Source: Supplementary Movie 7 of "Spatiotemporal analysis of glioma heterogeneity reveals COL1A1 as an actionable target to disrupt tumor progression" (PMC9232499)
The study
The authors examine how cells are arranged and move inside high grade gliomas and at their edge, using tissue sections, gene expression, cultured brain slices and imaging in living mice.

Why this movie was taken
It is one of a set (Movies 5 to 9) filmed at the tumour border. Mouse NPA glioma cells (NRAS-G12V with knockdown of P53 and Atrx) carrying GFP (green) were implanted in the striatum of mT/mG mice, whose own cells all carry membrane tdTomato, so normal brain is red. About 19 days later the brain was cut into 300 µm slices, kept alive in culture and filmed by confocal microscopy. No Col1a1 knockdown was used here. Single panel, one field. Images were taken every 10 min for 186 cycles (about 31 h); the file has 62 frames, so it may keep every third image, but this is not stated. No clock or scale bar is visible in the first and last frames.

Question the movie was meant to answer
How do glioma cells move at the border with normal brain, and does movement differ from place to place?

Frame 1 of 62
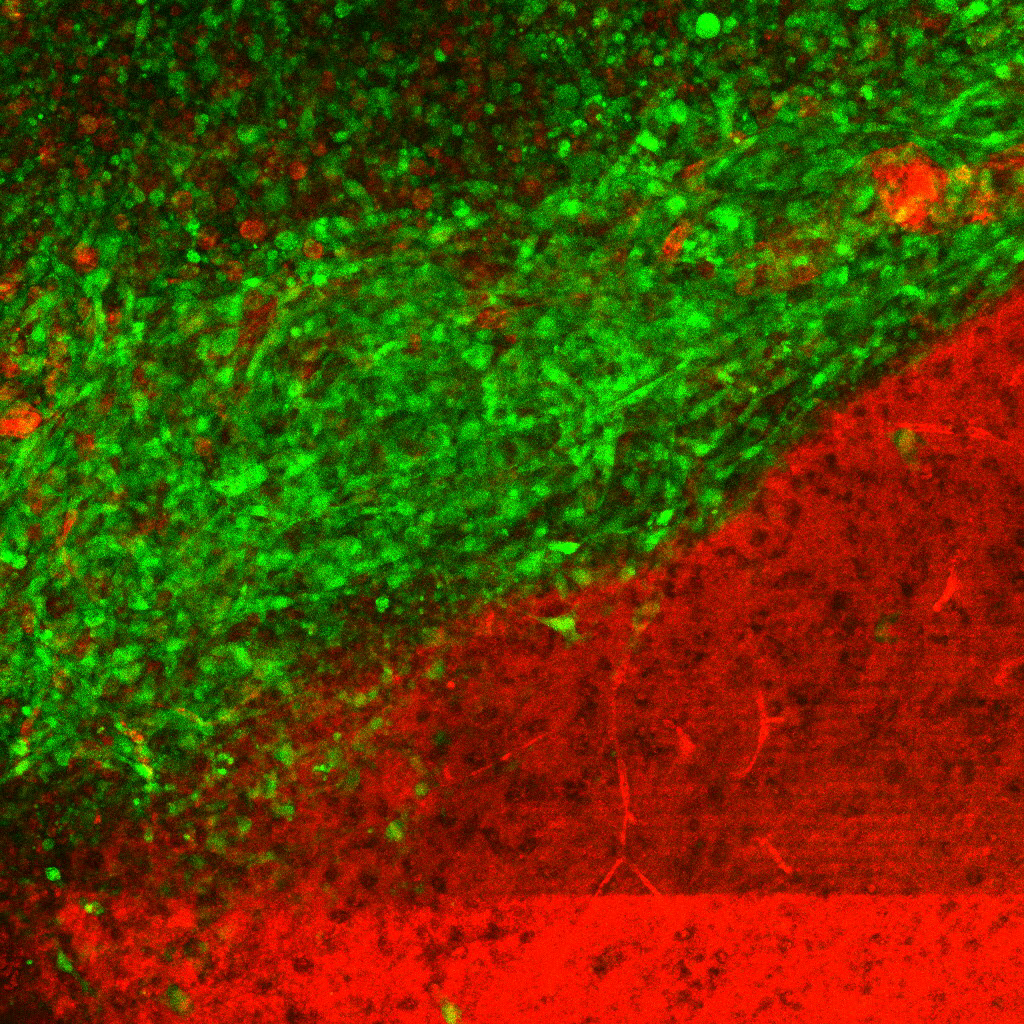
This slice holds a living tumour border, where NPA glioma cells carrying GFP meet host brain whose membranes carry tdTomato. NRAS-G12V drives growth signalling in the glioma cells, while p53 knockdown weakens their damage checkpoints and Atrx knockdown disturbs chromatin maintenance. In other gliomas, cells enter brain singly along vessels and fibre tracts, or as collective groups; filming for about 31 h should show which happens here, and whether it varies along the border.

The host neuropil is a dense mesh of tdTomato membranes, dotted with dark spots that are probably cell bodies and crossed by thin, branching capillaries (the abrupt bright band is a scan-intensity step, not anatomy). The tumour has largely replaced that mesh. Along one stretch, its edge is sharp, and elongated glioma cells lie roughly parallel to it, suggesting a cohesive front. Farther along, the edge dissolves, with GFP cells scattered among host tissue. A few isolated cells already lie inside the brain, including a tapered one just beyond the border, close to a capillary. Deeper in the tumour, cells are rounder and looser, with small GFP fragments that may be dying cells. Round tdTomato cells among them are host-derived, probably infiltrating macrophages. Alignment only hints at movement; direction and speed remain unknown.

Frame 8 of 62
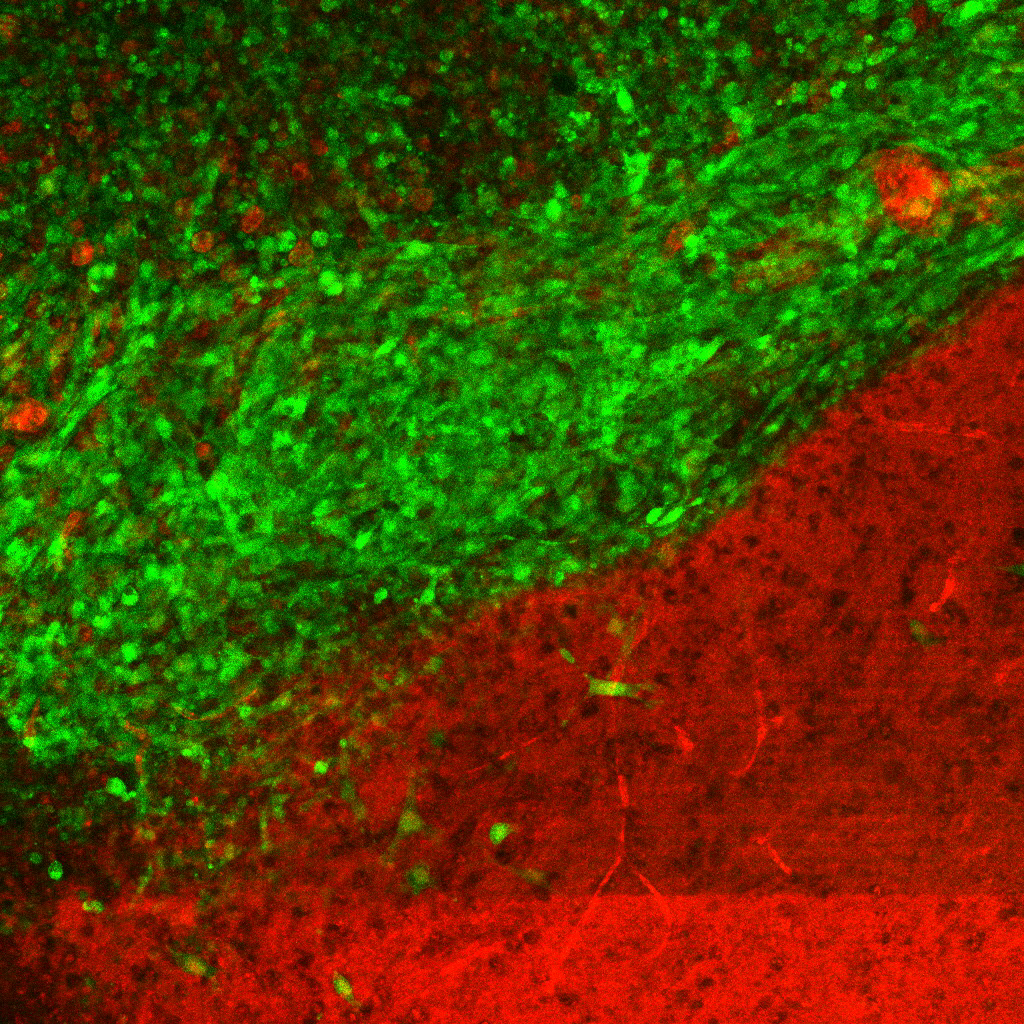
Glioma cells are now clearly invading one by one, while the sharp border holds its line against fixed host capillaries, so slice drift cannot explain the travel. The tapered cell first lingers at the edge, then speeds up into the brain and now stretches across the nearby capillary. Lying across the vessel, it does not appear to be tracking along it so far. An isolated cell beyond the sharp edge heads steadily away from the tumour to the limit of the field. Another does the opposite: it starts at the deep edge of the field, travels back toward the tumour for about 3 h, swings toward the capillary and rounds up. Single cells therefore explore rather than simply radiate outward, probably pulling themselves through neuropil with actomyosin. More of them lie beyond the diffuse edge.

Inside the tumour, neighbouring cells have gathered into a clearer elongated stream beside a fixed host structure, probably a vessel; shared flow is not yet established. Several round tdTomato cells barely move, which gives no support for actively migrating macrophages.

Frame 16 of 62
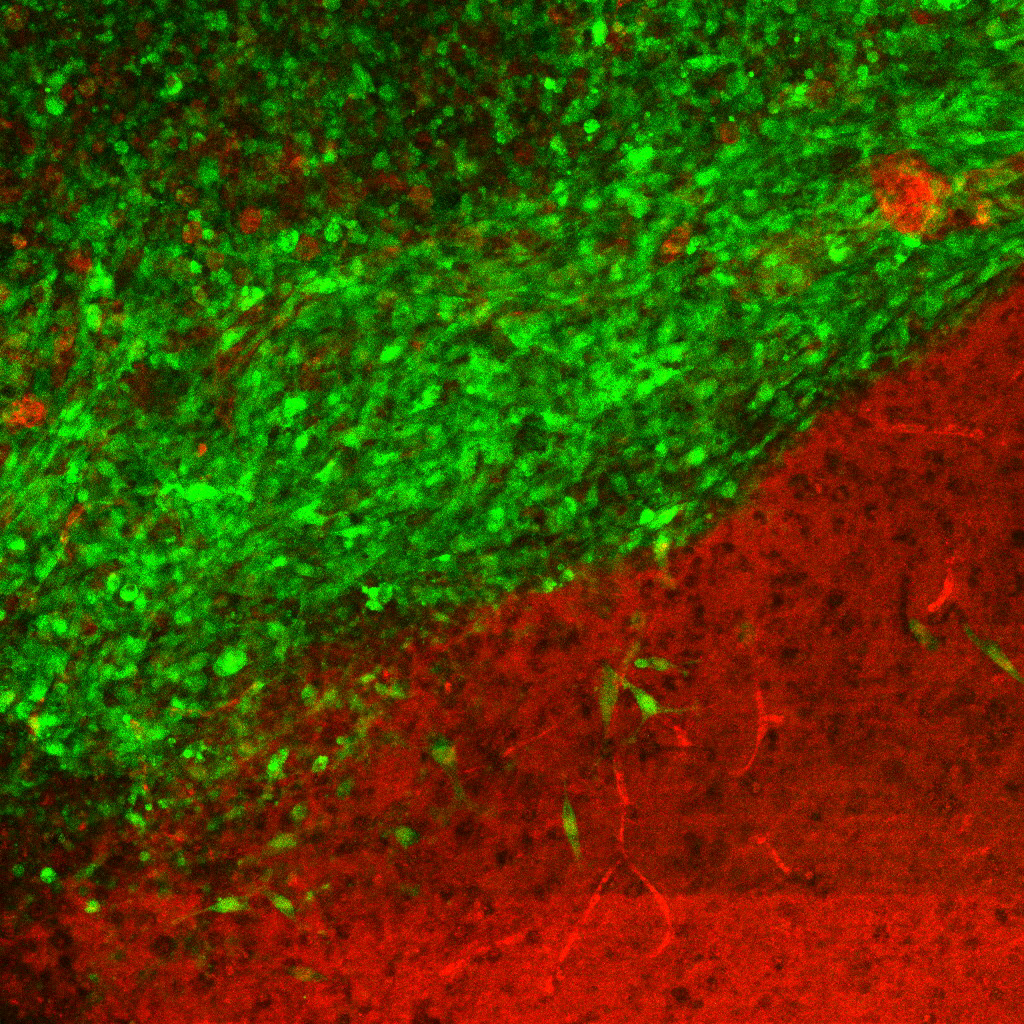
Glioma cells are now gathering at one entry point, where a host capillary meets the sharp border, and their paths are turning rather than running straight outward. The cell lying across the capillary sends a long process sideways into the neuropil, then shortens, turns and branches, as if testing one direction before choosing another. A second cell moves in from the border close alongside the vessel. A thin third cell, probably one that has lain against the vessel throughout this interval, now begins to slide along it. This makes vessel guidance more plausible than the last note suggested, though a shared path of least resistance would look similar. Another cell is newly protruding from the sharp edge nearby.

The rounded cell deeper in the brain moves toward the capillary's line and slightly back toward the tumour, stretches into a spindle, then turns deeper again. Beyond the sharp edge, a long cell comes in from outside the field and moves toward the tumour. Beyond the diffuse edge, several cells also shift back, so scattering there is not steady outward advance. Inside the tumour, elongated cells remain aligned, but shared flow is still unproven.

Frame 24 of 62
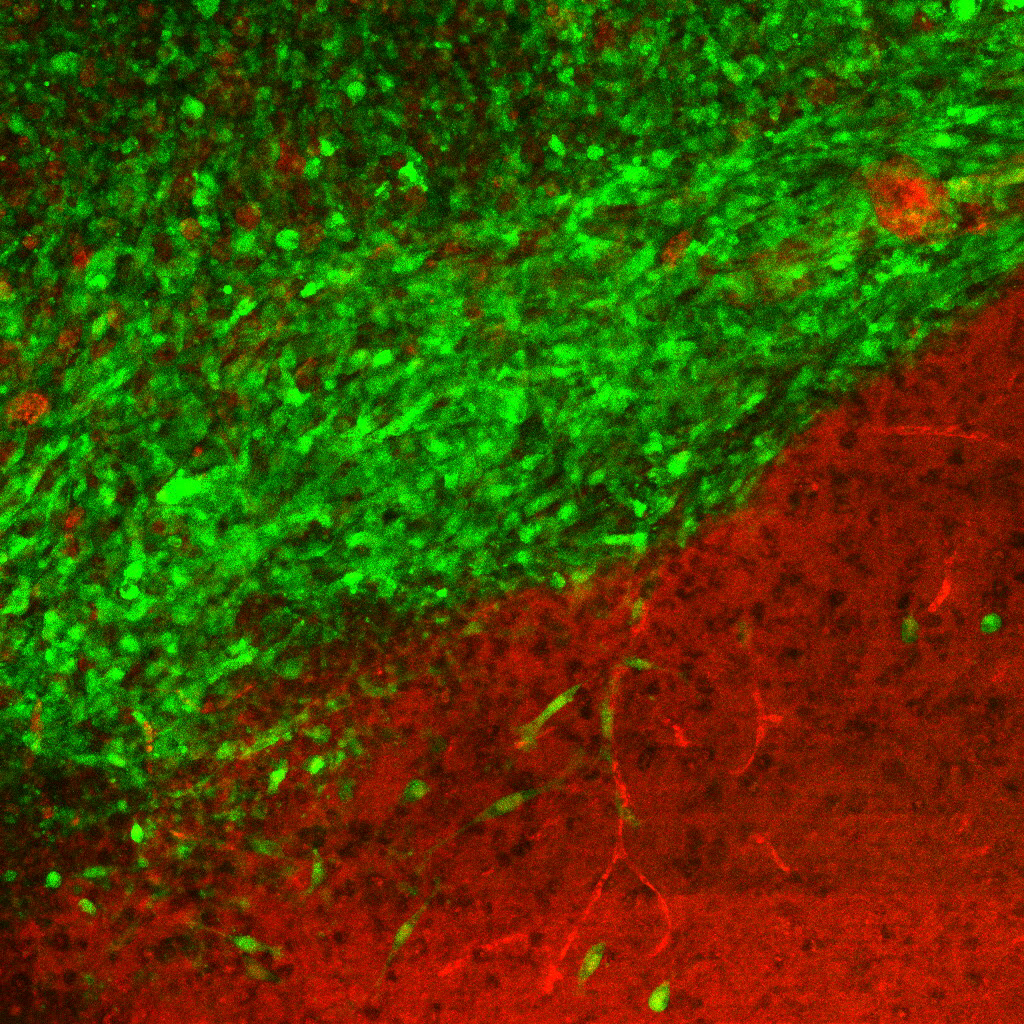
Glioma cells ahead of the border now split between vessel-following and free routes, so the capillary works as a real but optional guide. From the cluster at the entry point, a thin cell keeps its long axis on the vessel and slides nearly to the fork in about 3 to 4 h. Another stretches across the vessel, then leaves obliquely through open neuropil as a spindle. A third thins out along the vessel and follows the first. The spindle last seen turning deeper continues beside the vessel, rounding briefly and elongating again.

Traffic also runs inward. Beyond the fork, a bright cell enters from deeper brain at the edge of the field, moves toward the tumour and then slows. Between the capillary and the diffuse edge, a branched cell moving deeper and a rounded cell ahead of it meet, touch and part. Both were separate beforehand, so this is an encounter rather than a division. Beyond the sharp edge, the long outlying cell retracts early and stays rounded.

The sharp border scarcely advances. Behind it, elongated cells form more distinct bundles roughly parallel to the edge, favouring collective organisation, though a common direction of flow is still unproven.

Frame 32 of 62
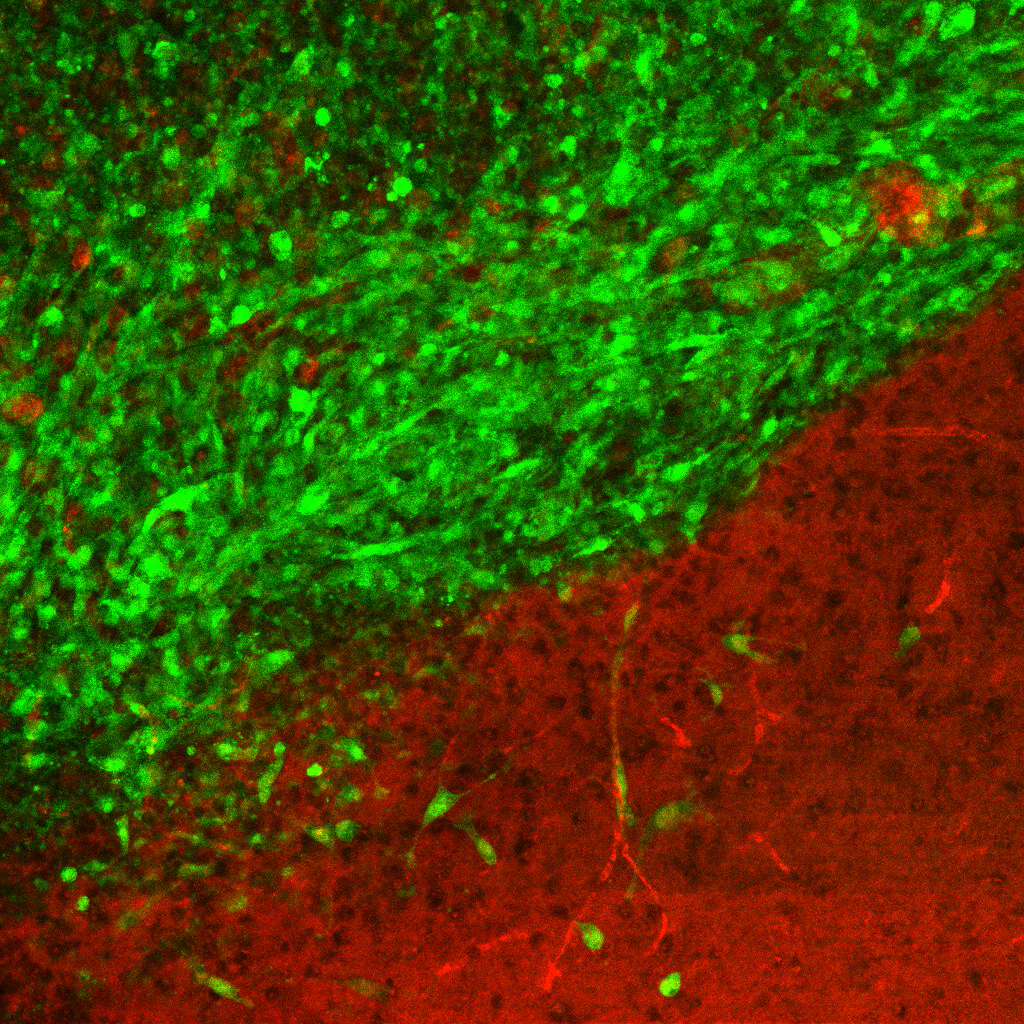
Glioma cells at the capillary entry point are now fanning out, further evidence that the vessel is an optional route. Two leave sideways into neuropil: the small one starting beside the vessel slows and stops just short of a second capillary, while the one that leaves the border soon after keeps its pace on a similar path and arrives level with that capillary, its leading end forked. A thin cell meanwhile slides along the first vessel until it comes up behind the cell already near the fork, then stalls. A spindle approaches that first vessel from the tumour's diffuse side, and a broad cell then appears on its far side, so it probably crossed, though a vessel-bound cell peeling away would look similar.

Toward the diffuse edge, one free spindle slows and becomes multipolar, while another swings toward the vessel and then back toward the tumour, a search-like path rather than outward advance. The two cells beyond the fork round up and barely move. The rounded outlier resumes travel and leaves the field, so its stop was temporary.

The sharp border still holds. Behind it, bundles lengthen as cells stretch along a common axis, while rounder cells deeper inside stay nearly in place; alignment is strengthening, but one-way flow remains unproven.

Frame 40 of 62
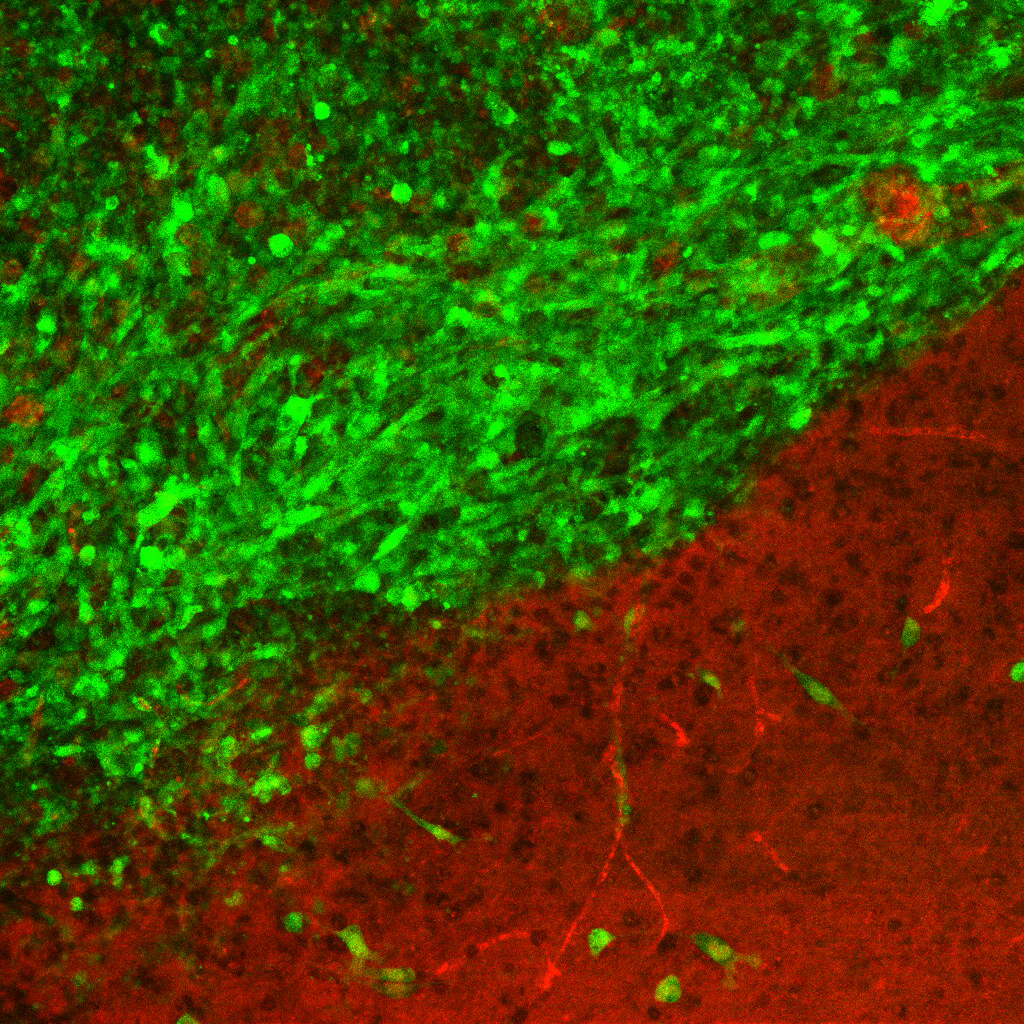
Glioma cells now invade in bursts, with mobile and resting cells side by side in the same neuropil. The forked cell at the second capillary crosses it early, narrows to a spindle, then nearly stops. The broad cell beside the first vessel advances past its fork and extends several processes, while the two rounded cells nearby hardly move. Such contrasts favour switching of each cell's own motility, though local matrix or depth differences could contribute.

Beyond the diffuse edge, the two free spindles move deeper while sweeping sideways away from the first vessel, ending close together near another capillary. A new long spindle then emerges from the scattered cells, so this zone keeps supplying single invaders.

At the sharp edge, a bright, rounded cell stays at the boundary without entering brain, consistent with local confinement. Behind it, bundles persist while small GFP-poor gaps open between them, probably as cells rearrange or leave the optical plane. A common flow direction remains unproven.

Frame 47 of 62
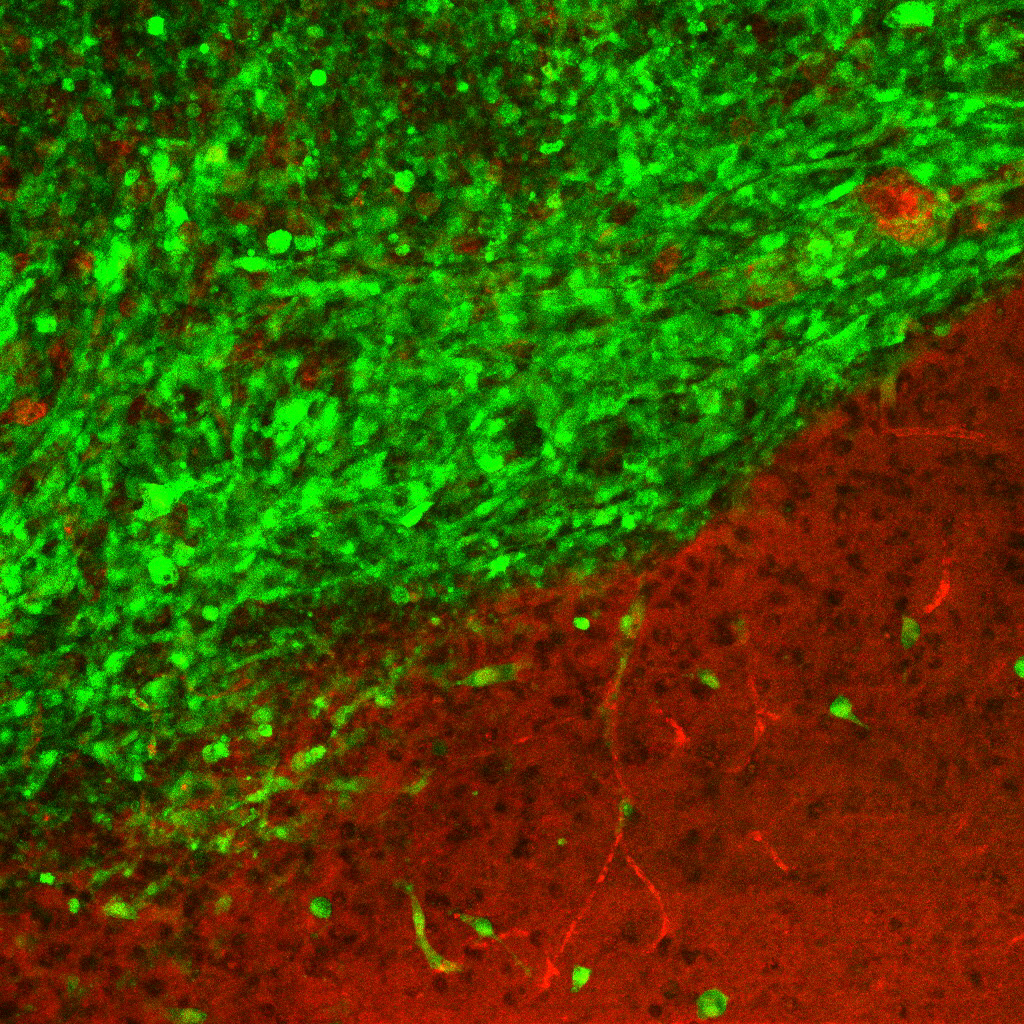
Glioma cells keep switching between travel and rest. The crossing spindle beyond the second capillary holds nearly still, then draws in its long body and rounds up with one remaining tail, probably losing front-rear polarity. Meanwhile, one of the scattered zone's newer spindles moves steadily deeper, turning and reshaping as it reaches the next capillary. The two spindles already there meet a third, dimmer cell and separate: one turns back toward the first vessel's side and becomes the long, bent cell, another moves off sideways, and the dim one heads out of the field.

Beyond the fork, the broad cell leaves across the deep edge of the field, and late in the interval a cell, perhaps the same one, comes back in there and rounds up. One rounded cell creeps outward, so its rest was not permanent; its neighbour fades within about an hour, by leaving the focal plane or dying.

Along the diffuse edge, cells form oblique streaks, and another spindle leaves from nearer the main border, suggesting local alignment as well as single-cell escape. The sharp border still holds, but late on a cell pushes a process into brain near a capillary, so confinement there is leaky.

Inside the tumour, one bundle arches around tdTomato-positive host cells. Its curve could reflect a swirl, but several bright neighbours change shape without travelling, so rotation is not shown.

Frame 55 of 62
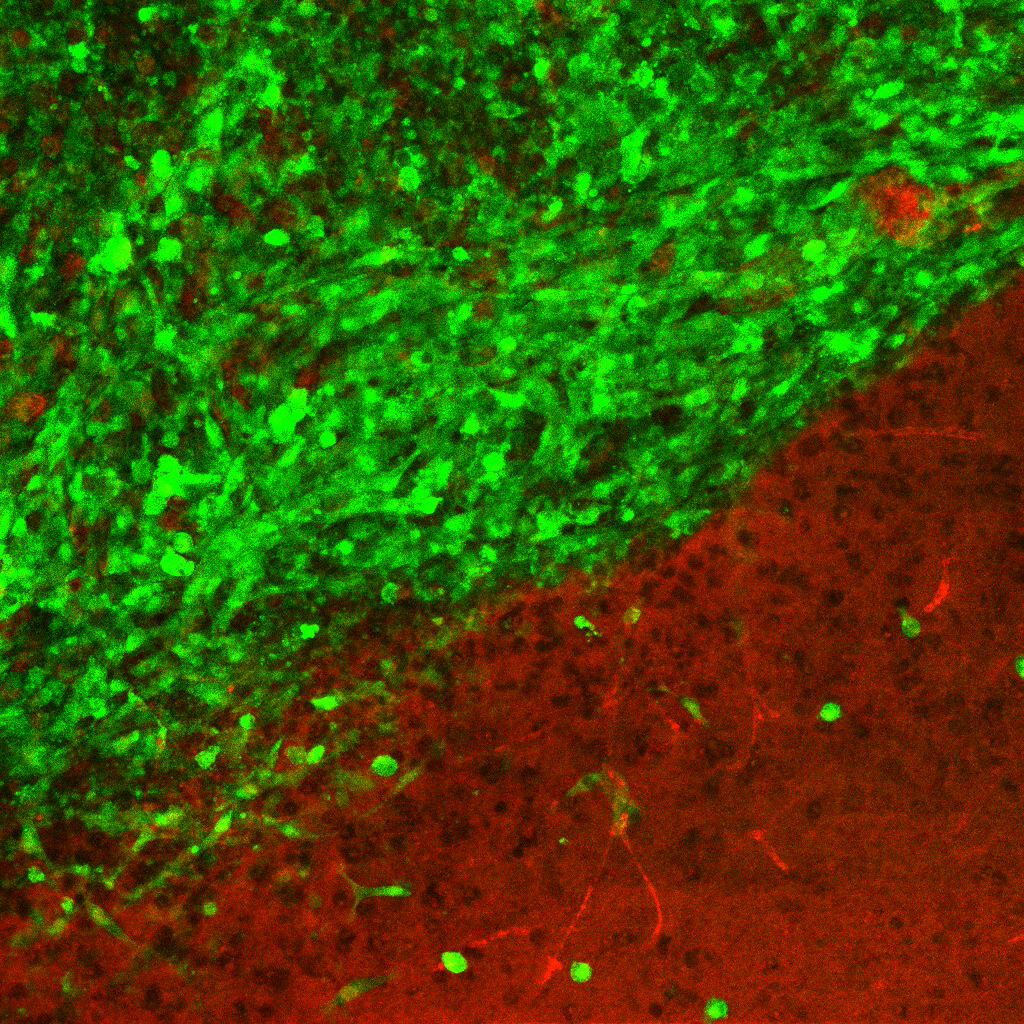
The capillary again acts as a track for a glioma cell, strengthening the case for optional vessel guidance. A thin cell at the entry point elongates along the vessel, draws its rear away from the border and slides to the fork in about 3 h, coming up against a cell already resting there. On the way it sends a thick process sideways into neuropil, then draws most of it back, probably choosing a direction by competing protrusions.

Others stop. The long bent cell contracts toward its front and rounds up at the next capillary; the cell beyond the second capillary loses its tail. The newer spindle beside the bent cell turns back toward the tumour, its end toward the tumour now forked. A small cell that had been resting short of the second capillary starts to move deeper again, so rest can be reversed. A rounded cell near the entry point breaks into bright fragments, probably dying, so rounding need not mean rest.

The sharp border still holds, and its late protrusion fades, through retraction or leaving focus. Inside, one spindle travels along a bundle parallel to the border while bright neighbours stay nearly put: bundle-guided movement in at least one cell, but not shared flow.

